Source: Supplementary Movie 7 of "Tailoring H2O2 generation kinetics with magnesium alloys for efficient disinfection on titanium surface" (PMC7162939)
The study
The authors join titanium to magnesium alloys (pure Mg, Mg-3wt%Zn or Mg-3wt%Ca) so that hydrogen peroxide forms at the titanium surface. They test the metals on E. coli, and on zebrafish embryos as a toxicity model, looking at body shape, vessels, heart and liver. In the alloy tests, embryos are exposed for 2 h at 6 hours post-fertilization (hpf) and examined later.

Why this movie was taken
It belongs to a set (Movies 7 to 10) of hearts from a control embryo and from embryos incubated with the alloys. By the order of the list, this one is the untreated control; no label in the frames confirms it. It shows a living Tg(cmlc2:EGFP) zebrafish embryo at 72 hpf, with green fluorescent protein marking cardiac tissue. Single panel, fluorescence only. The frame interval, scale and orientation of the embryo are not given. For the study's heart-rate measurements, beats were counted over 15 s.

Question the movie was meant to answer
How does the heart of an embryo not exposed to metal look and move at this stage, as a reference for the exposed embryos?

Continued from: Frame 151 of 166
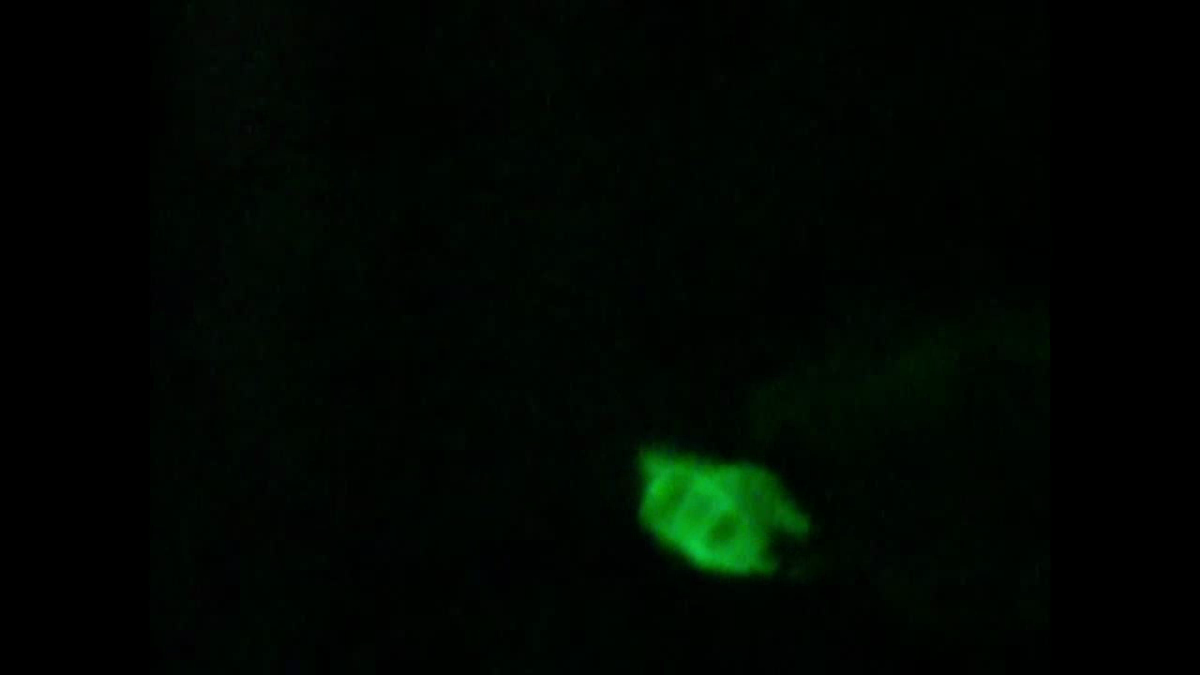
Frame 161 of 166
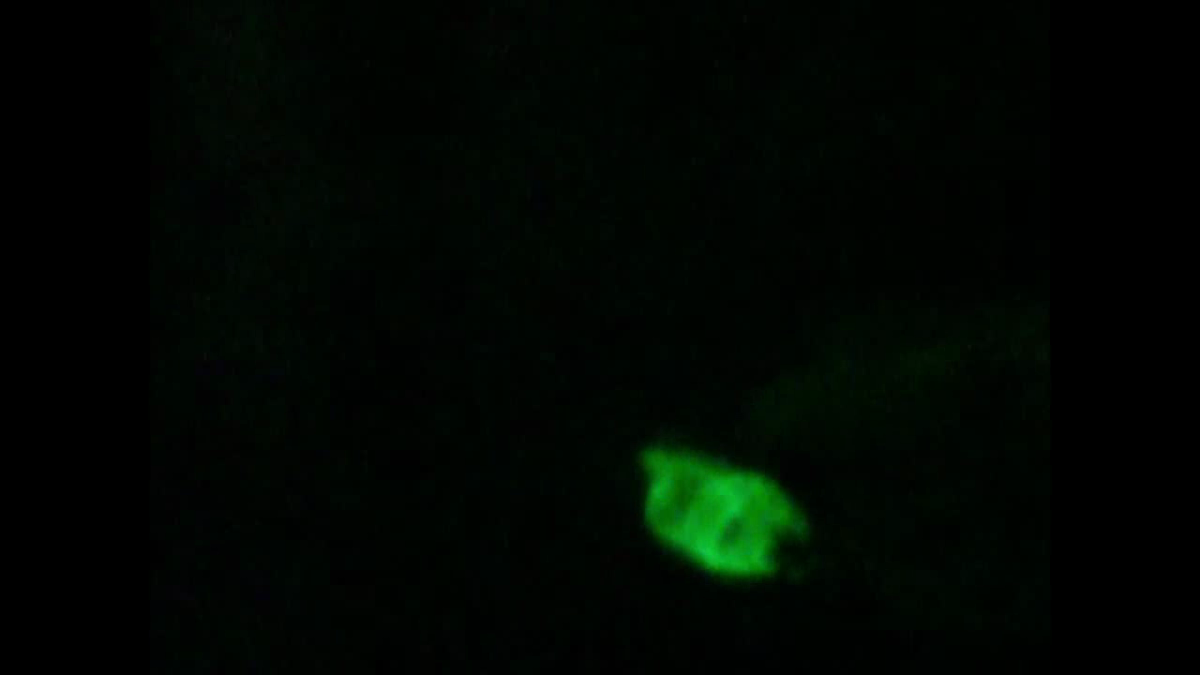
The heart runs through most of another beat and is now in mid-systole: the ventricle is emptying while the atrium starts to refill. The atrium first finishes filling, its shoulder still rounded through frame 154 while the ventricle stays narrow. The presumed inflow lobe brightens by 153, before the shoulder collapses. This repeats the order seen around frame 111, but the ventricle's outer wall has also begun to bow out by then, so it supports inflow muscle shortening first only weakly; filling could also shift the lobe.

By 156 the atrium has contracted into a thick ring and the ventricle has opened almost fully. By 158 the ring's opening is a small slit and the ventricle is already slightly narrower. Its lumen then shrinks to less than half, its outer wall moves inward and the myocardium beside it broadens, as expected of ejection.

The ring's opening is slightly rounder at 153 to 154, but most of its widening still comes abruptly, by 155, as the shoulder collapses and the ventricle opens. That timing suits a canal opening to atrial outflow as well as an atrial rim thickening around its cavity.

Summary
The 72 hpf heart works as two pumps in series. EGFP in its muscle shows both walls moving, but not the blood. In each cycle the yolk-side chamber, probably the atrium, rounds up, then flattens within about two frames as a thick ring appears (frames 2–4, 15–17, 140–142, 154–156). The presumed ventricle opens as this happens, then empties more slowly over five to seven frames while the atrium refills (145–151). Ventricular emptying starts about a third of a cycle after the atrium begins to flatten, which supports the atrium-first order. In other zebrafish hearts, pacemaker cells at the inflow and a delay at the atrioventricular canal produce this order [PMC2430899].

The whole movie holds 12 evenly spaced ventricular openings, starting near frames 3, 15–17, 30, 43, 57, 71, 85, 98, 113, 127, 141 and 155, or one about every 13.8 frames. No beat is skipped. The greatest and smallest ventricular lumen stay nearly constant from beat to beat, so contraction does not visibly weaken and neither chamber dilates. A new image comes only about every second frame, so each beat is sampled about seven times, and frames 162–166 repeat frame 161.

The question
The movie answers partly. As a reference, this heart is compact, with two chambers that appear closely apposed or overlapping, as in a looped heart, and it is not stretched into a string. It beats regularly, with one atrial squeeze per ventricular opening throughout. Frames 3–15 and 151–161 show the cycle, and frames 41 and 123 the nearly empty ventricle.

The rate in beats per minute cannot be given without the frame interval. If the file played in real time at 30 frames per second, which is not stated, it would be about 130, inside the usual 120–180 [PMC8284633]. Chamber identity, looping angle and ejected volume remain uncertain in one unlabelled view. In another control of the study (Movie 11), the yolk-side chamber distends as a thin arched wall while the other chamber is narrow, which supports atrium. The control identity is inferred from the list order, and one embryo cannot show normal variation.

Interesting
First, the presumed inflow lobe brightens while the atrial shoulder is still round (frames 97, 111 and 153). Pacemaker muscle may shorten first. My confidence is low, because the ring's centre and the ventricle's outer wall start to change in the same images, and filling or a depth shift could look the same. Fast calcium imaging with an inflow marker such as Isl1 would test it.

Second, the ventricle stays nearly closed until the atrium collapses, and is already broad while the ring is still wide (141–142). Atrial contraction may supply most filling, as in young adult zebrafish [PMC5278526], with possible help from ventricular recoil. Fast filling and slow ejection also match blood flow measured at this age [PMC8284633]. I am fairly sure of the timing, not the cause. Tracking red cells while silencing the atrium optogenetically would separate the two.

Third, the ring's opening is wide only during atrial collapse and stays small through ejection, as an atrioventricular canal would, though a contracting atrium around its own cavity is not excluded. The opening also shifts toward the ventricle's outer wall during ejection and atrial refilling, by about a tenth of the heart's length, while the lobe near the yolk barely moves. The ventricle may pull the junction and help the atrium refill; a slide of the whole heart is unlikely, but rotation is possible. Light-sheet imaging with separate atrial and ventricular reporters could settle what the ring is.

